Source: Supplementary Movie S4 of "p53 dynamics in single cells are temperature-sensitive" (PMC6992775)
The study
The authors grow human A549 lung carcinoma cells at set temperatures from 33 °C to 41 °C, with or without 10 Gy of X-rays to damage DNA, and follow the tumour suppressor p53 in individual living cells.

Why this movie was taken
It belongs to a set (S1–S10) comparing untreated and irradiated cells after 14 h of equilibration at each temperature. The file carries only its number as a caption; from the order in the text it is most likely 35 °C with 10 Gy, but the exact temperature and whether these cells were irradiated are not certain. Green is p53 fused to the yellow fluorescent protein mVenus; brighter means more p53. The cells also carry a nuclear marker (H2B-mCerulean), which is not apparent in the frames supplied. Single panel, widefield, 20× objective. Images were taken every 15 min, so 97 frames cover about 24 h. No clock or scale bar.

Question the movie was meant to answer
Does the p53 signal in individual cells change over a day under this condition, and if so, when and in which cells?

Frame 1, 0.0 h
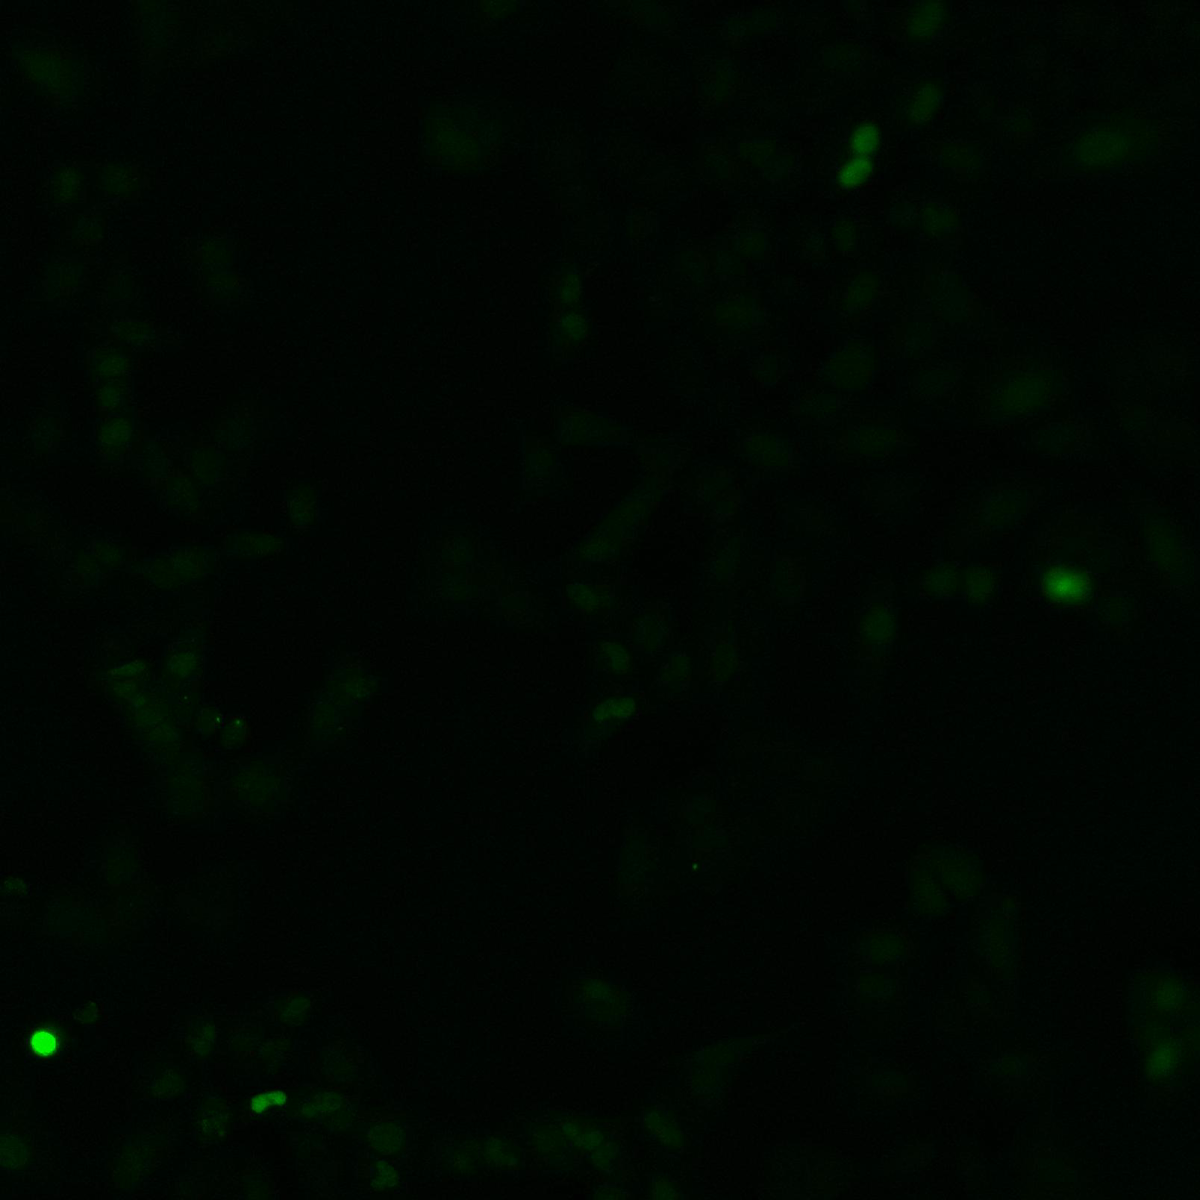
These A549 lung carcinoma cells carry wild-type p53, and the mVenus fusion reports how much of it each cell holds. In unstressed cells, p53 is made continuously, but the ubiquitin ligase MDM2 marks it for destruction within tens of minutes, so levels stay low. Double-strand breaks, such as those X-rays make, activate ATM and related kinases, which weaken MDM2's grip. p53 then accumulates in the nucleus and switches on genes for arrest and repair, along with MDM2 itself. In other work at 37 °C, this delayed negative feedback produces p53 pulses about every 5 to 6 h. The experiment asks how temperature alters that behaviour, since synthesis, degradation and repair all depend on it.

At this moment most cells hold p53 near its basal level, with faint nuclei barely above background, so any damage response has not yet raised it across the population. A few nuclei are clearly brighter, including an adjacent pair that may be recently divided sisters sharing inherited p53 or damage. This scatter could reflect spontaneous damage, cell-cycle stage or unequal reporter expression. The intensely bright, compact round cell is probably mitotic, dying or detached, where rounding concentrates the fluorescence, so its brightness need not mean p53 induction.

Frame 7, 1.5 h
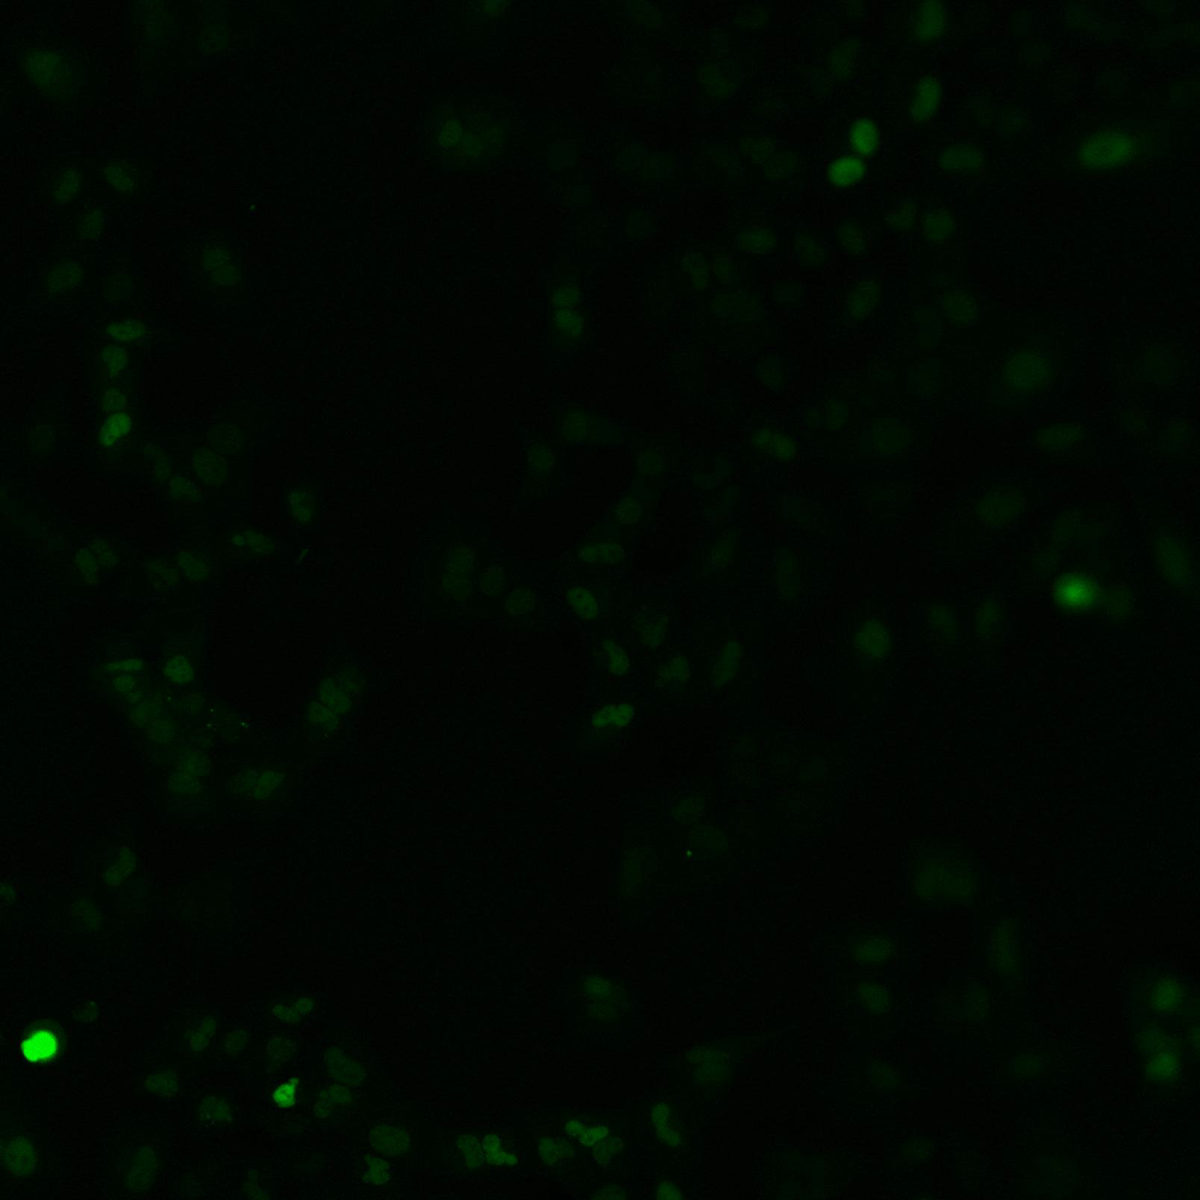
P53 is now building up in nuclei across much of the population, gradually rather than in a jump. Most nuclei that barely stood out at the start are modestly brighter and distinct from their cytoplasm. So many cells rising together points to a shared trigger, which favours the irradiated condition over scattered spontaneous damage. Probably ATM signalling is slowing MDM2-driven destruction while synthesis continues, so p53 accumulates before newly made MDM2 can pull it down. Sharper focus also makes nuclei clearer, so some of the apparent rise may not be extra protein.

The response is uneven: some nuclei remain faint, while the bright adjacent pair changes little, so a high starting level does not predict a larger rise. The intensely bright round cell stayed compact for over an hour and has now become lobed, which fits blebbing in a dying cell but could also be a late division.

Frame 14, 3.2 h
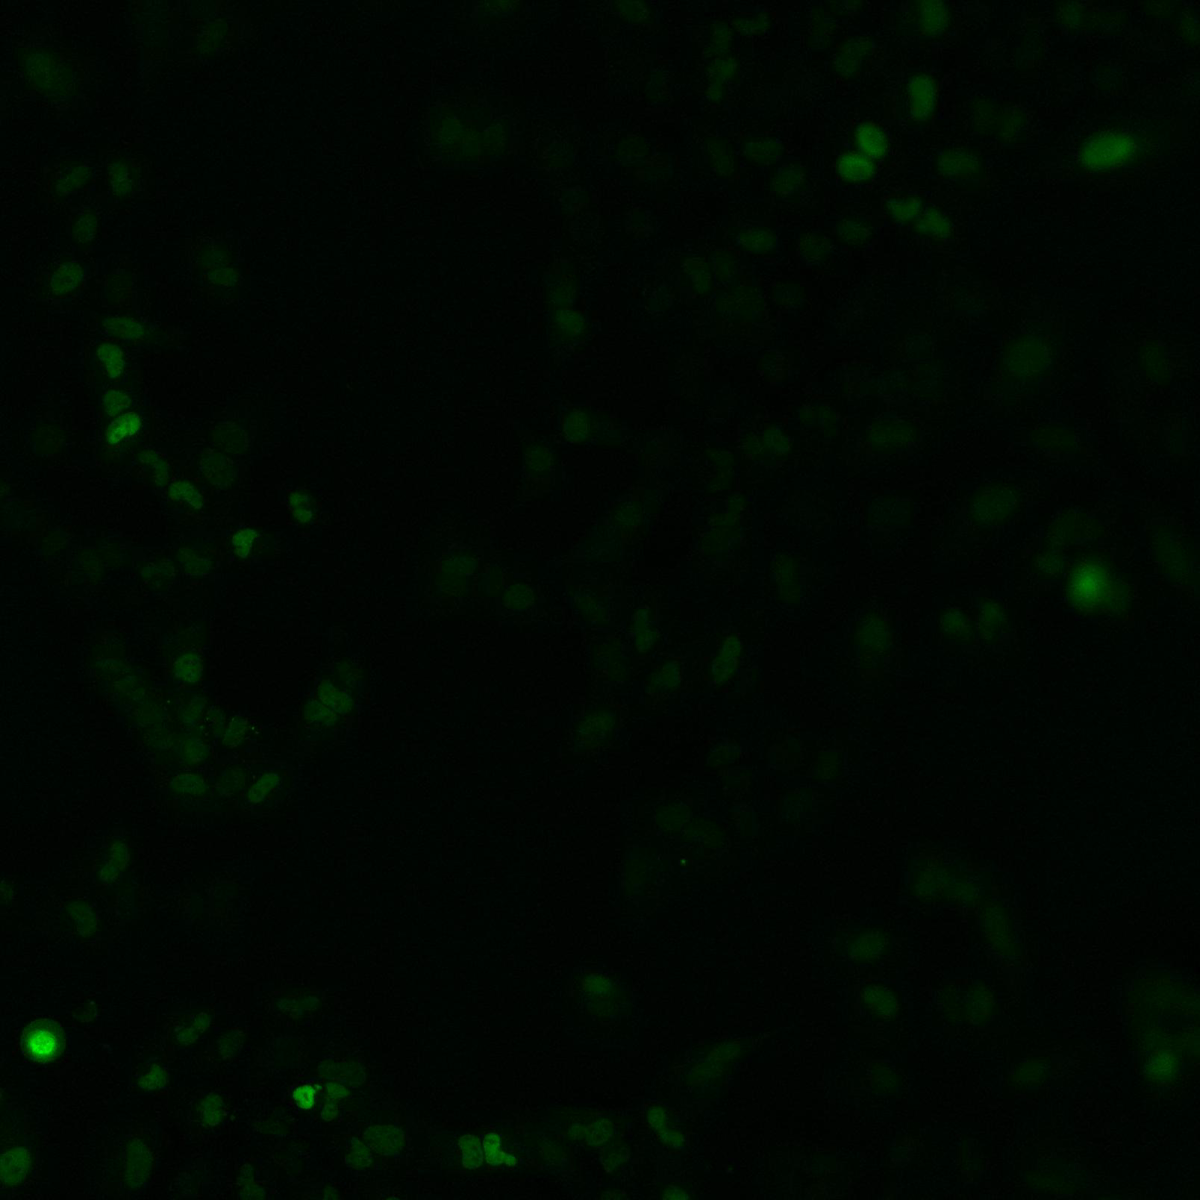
The shared rise in p53 continues to a crest at about 2.8 h, completing the rising side of a first pulse. By then about 85% of nuclei that can be followed have gained p53, typically 1.7-fold over the start, so a common trigger such as DNA damage is more likely than spontaneous pulses scattered in time. The gain is widest in the curved chain at the left, where nuclei near the top become some of the brightest in the field, and in a pair just below the bright sisters. In other work at 37 °C, the first pulse likewise peaks within a few hours of irradiation and is the best synchronised (PMC11965341).

The crest is not reached everywhere at once. The central cluster peaks at about 2.2 to 2.5 h and is easing back by 3.2 h, while parts of the left-hand chain are still climbing. Newly made MDM2 is probably restoring degradation in some cells before others. The bright sisters hold a high level throughout, without a comparable rise.

The intensely bright round cell did not divide, making late division unlikely. Its lobes smoothed into a single compact core within a dimmer rim by 2.5 h, and the core then faded. This fits a dying cell, probably losing reporter through leakage or proteolysis.

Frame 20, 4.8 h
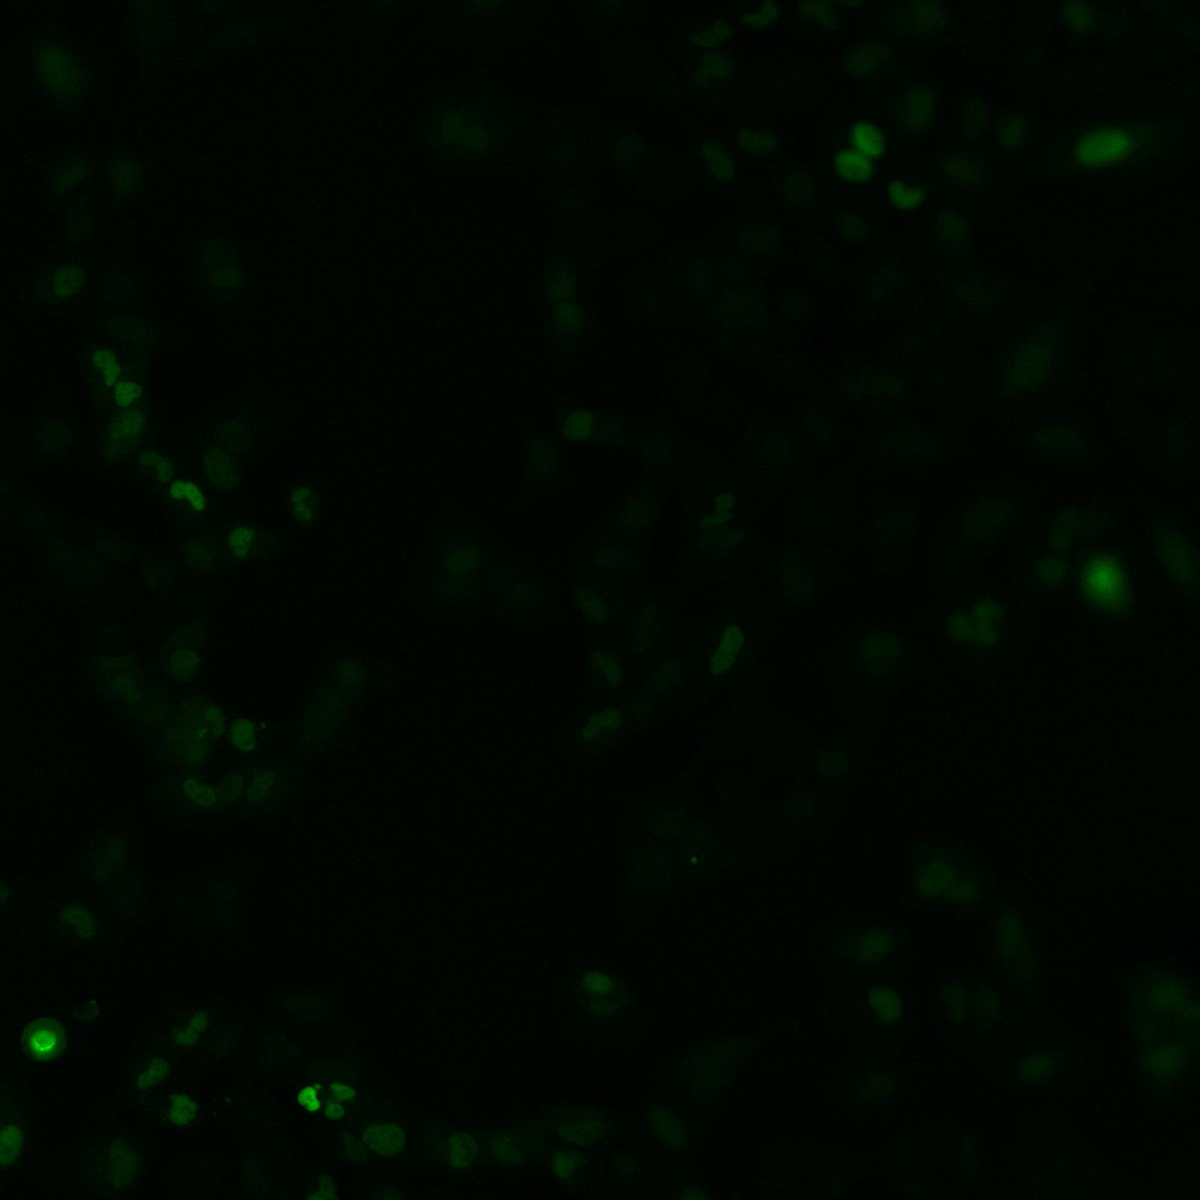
P53 is now falling in much of the population, so in many cells removal has overtaken synthesis. The decline is gradual. Nuclei at the top of the left-hand chain, many in the upper-right cluster and the small group beside the central gap sink toward background, while several cells lower in the chain stay bright. Newly made MDM2 is probably degrading p53 again, which would make this the falling side of the first pulse. A rise and fall shared by so many cells strengthens the case for irradiation, though it does not prove it.

The cells keep separate timing. Of the pair below the bright sisters, one nucleus fades from about 4.0 h while its neighbour stays bright. The sisters themselves hold most of their p53, perhaps through persistent damage or weaker feedback. Uniform photobleaching would not spare them so selectively, although defocus may exaggerate some losses. The dying round cell keeps losing signal from its core.

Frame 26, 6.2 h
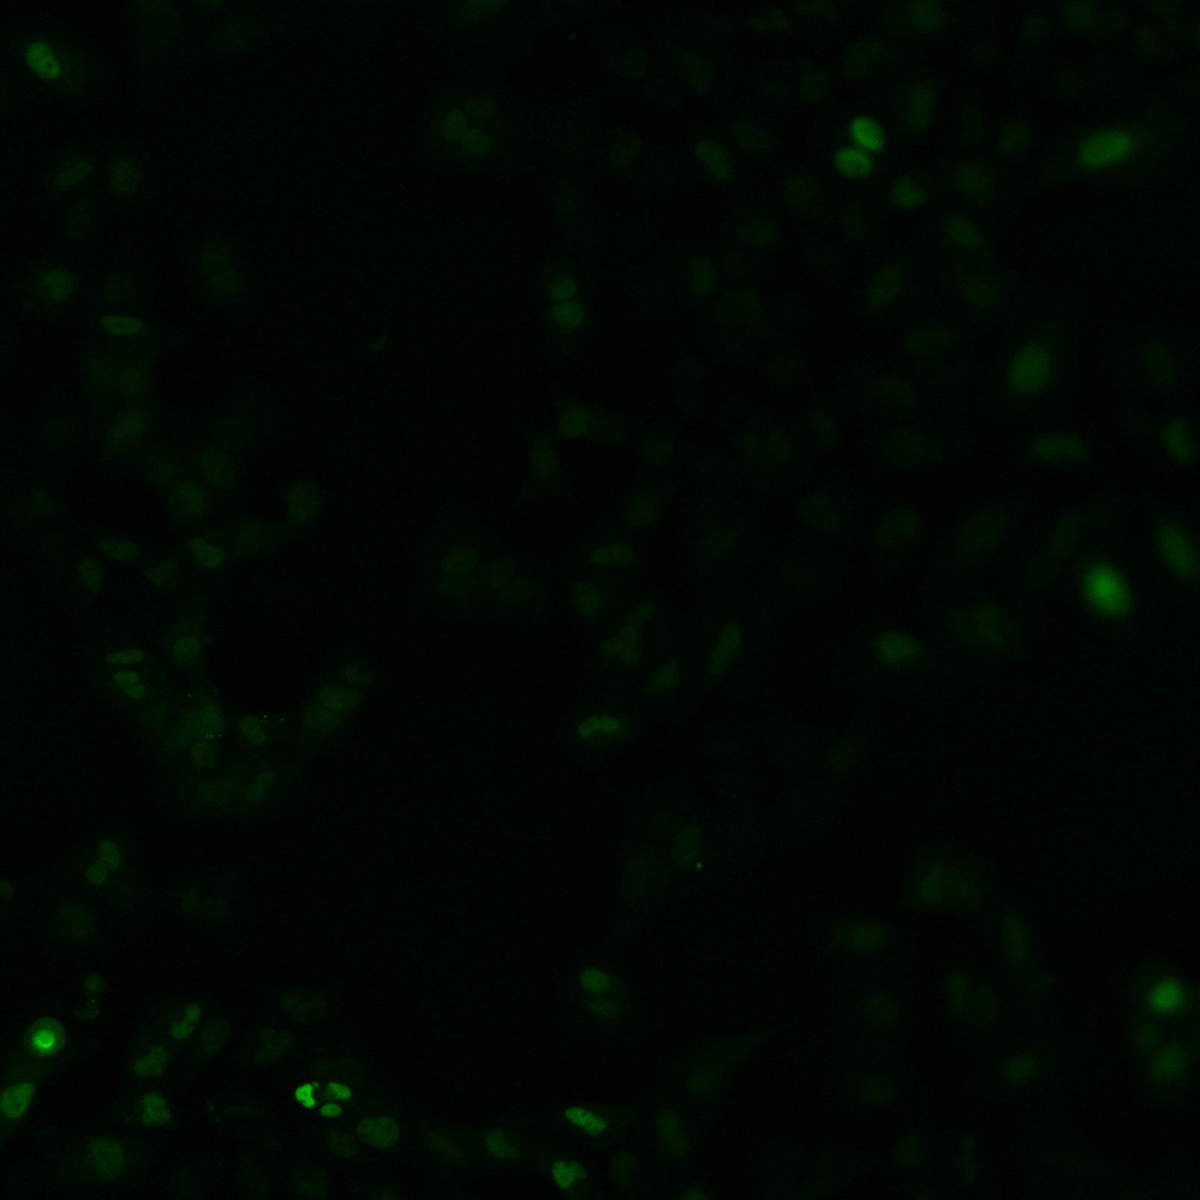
The first p53 pulse bottoms out at about 5.0 to 5.5 h, after which more cells are gaining p53 than losing it. The left-hand chain loses its signal in sequence: the bright pair near its top fades by about 5.2 h, while cells farther down hold on until nearly 6 h. These later losses fit the same MDM2-driven removal, reached at different times.

Over the same interval p53 builds up in previously faint nuclei, including several toward the right edge, one along the bottom row and a pair above the dying cell. The turn is modest: over this interval about 43% of followed nuclei gain and 29% lose p53. Because opposite changes occur side by side, bleaching or a uniform focus shift cannot explain them all, though sharper focus probably exaggerates the rise in the upper-left nucleus. Cells that finish their first pulse at different times and begin rising again would look like this, so loosening synchrony after a shared start explains the mixture as well as independent spontaneous pulses do.

The bright sisters still hold their p53, and the dying cell's core has changed little.

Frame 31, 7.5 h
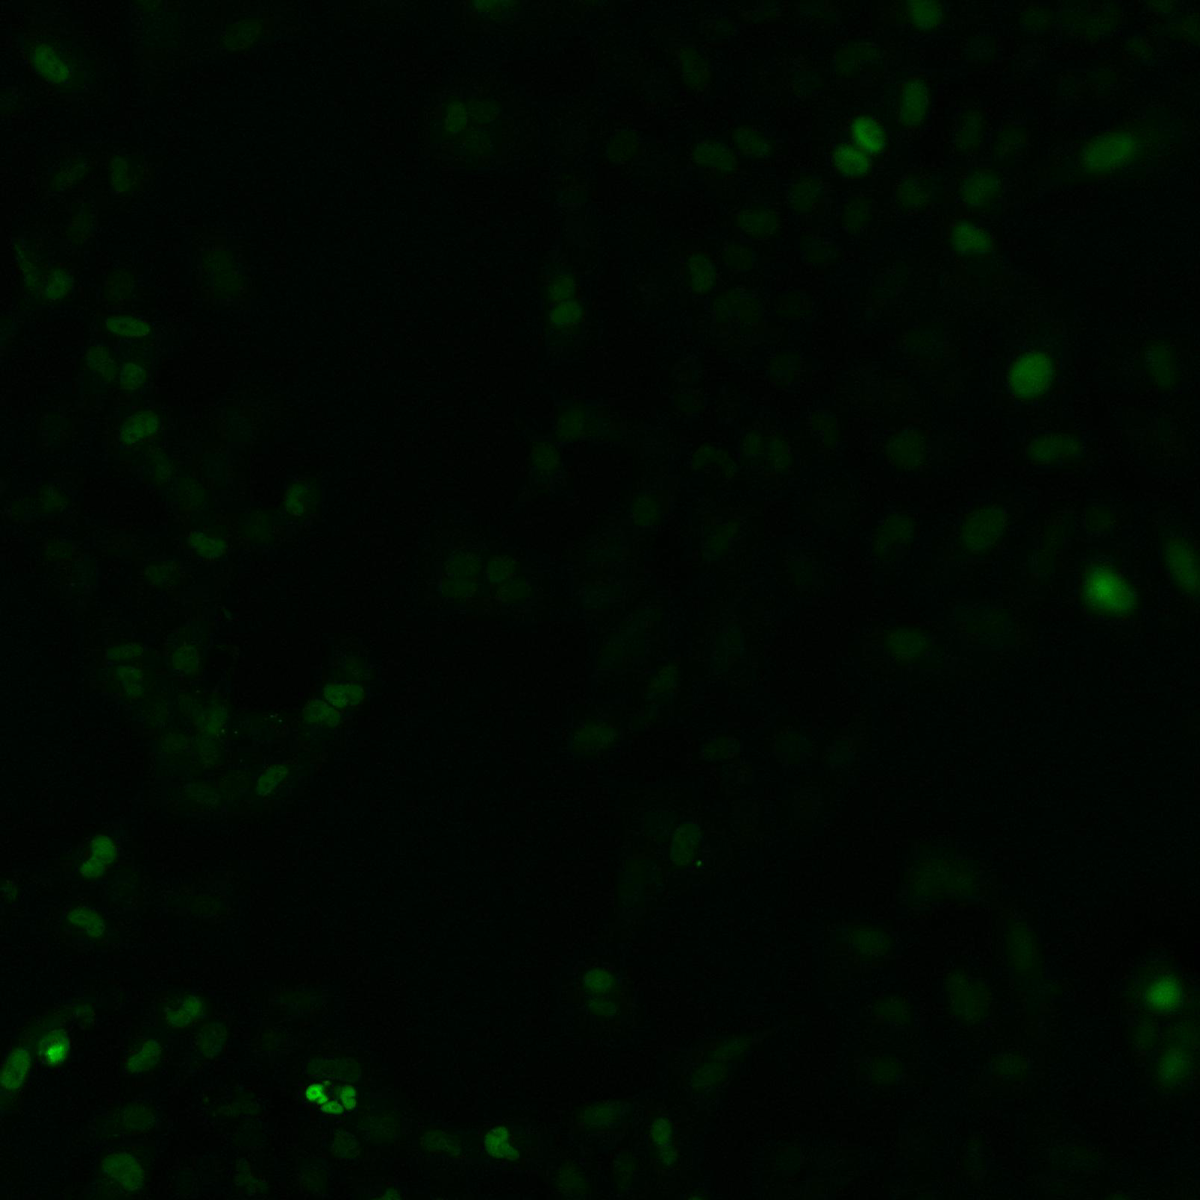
P53 is rising again in several groups that had lost it about three hours ago, so many cells are probably entering a second pulse. Nuclei at the top of the left-hand chain, in the upper-right cluster and beside the central gap become distinct again, mostly from about 7.0 h, and about twice as many followed nuclei gain p53 as lose it. Persistent damage signalling could drive this once p53 has fallen and MDM2 has declined with it. The first crest near 2.8 h makes the spacing roughly compatible with the 5 to 6 h period known at 37 °C, and supports the case for irradiation.

The rise is not universal: two bright bottom-row nuclei lose p53 while the pair above the dying cell and the nucleus below it brighten steadily. The largest gain is in one upper-right cell, which has risen about threefold since 5.2 h; it also rounds up, which concentrates the signal.

The bright sisters stay high. The dying cell's core turns irregular after 7.0 h, probably as its remains deform. In the bottom row, an intensely bright lobed nucleus, present from the start, now sits in a ring with smaller lobes beside it that have brightened gradually. The ring could be two adjoining lobed nuclei or one multinucleate cell.

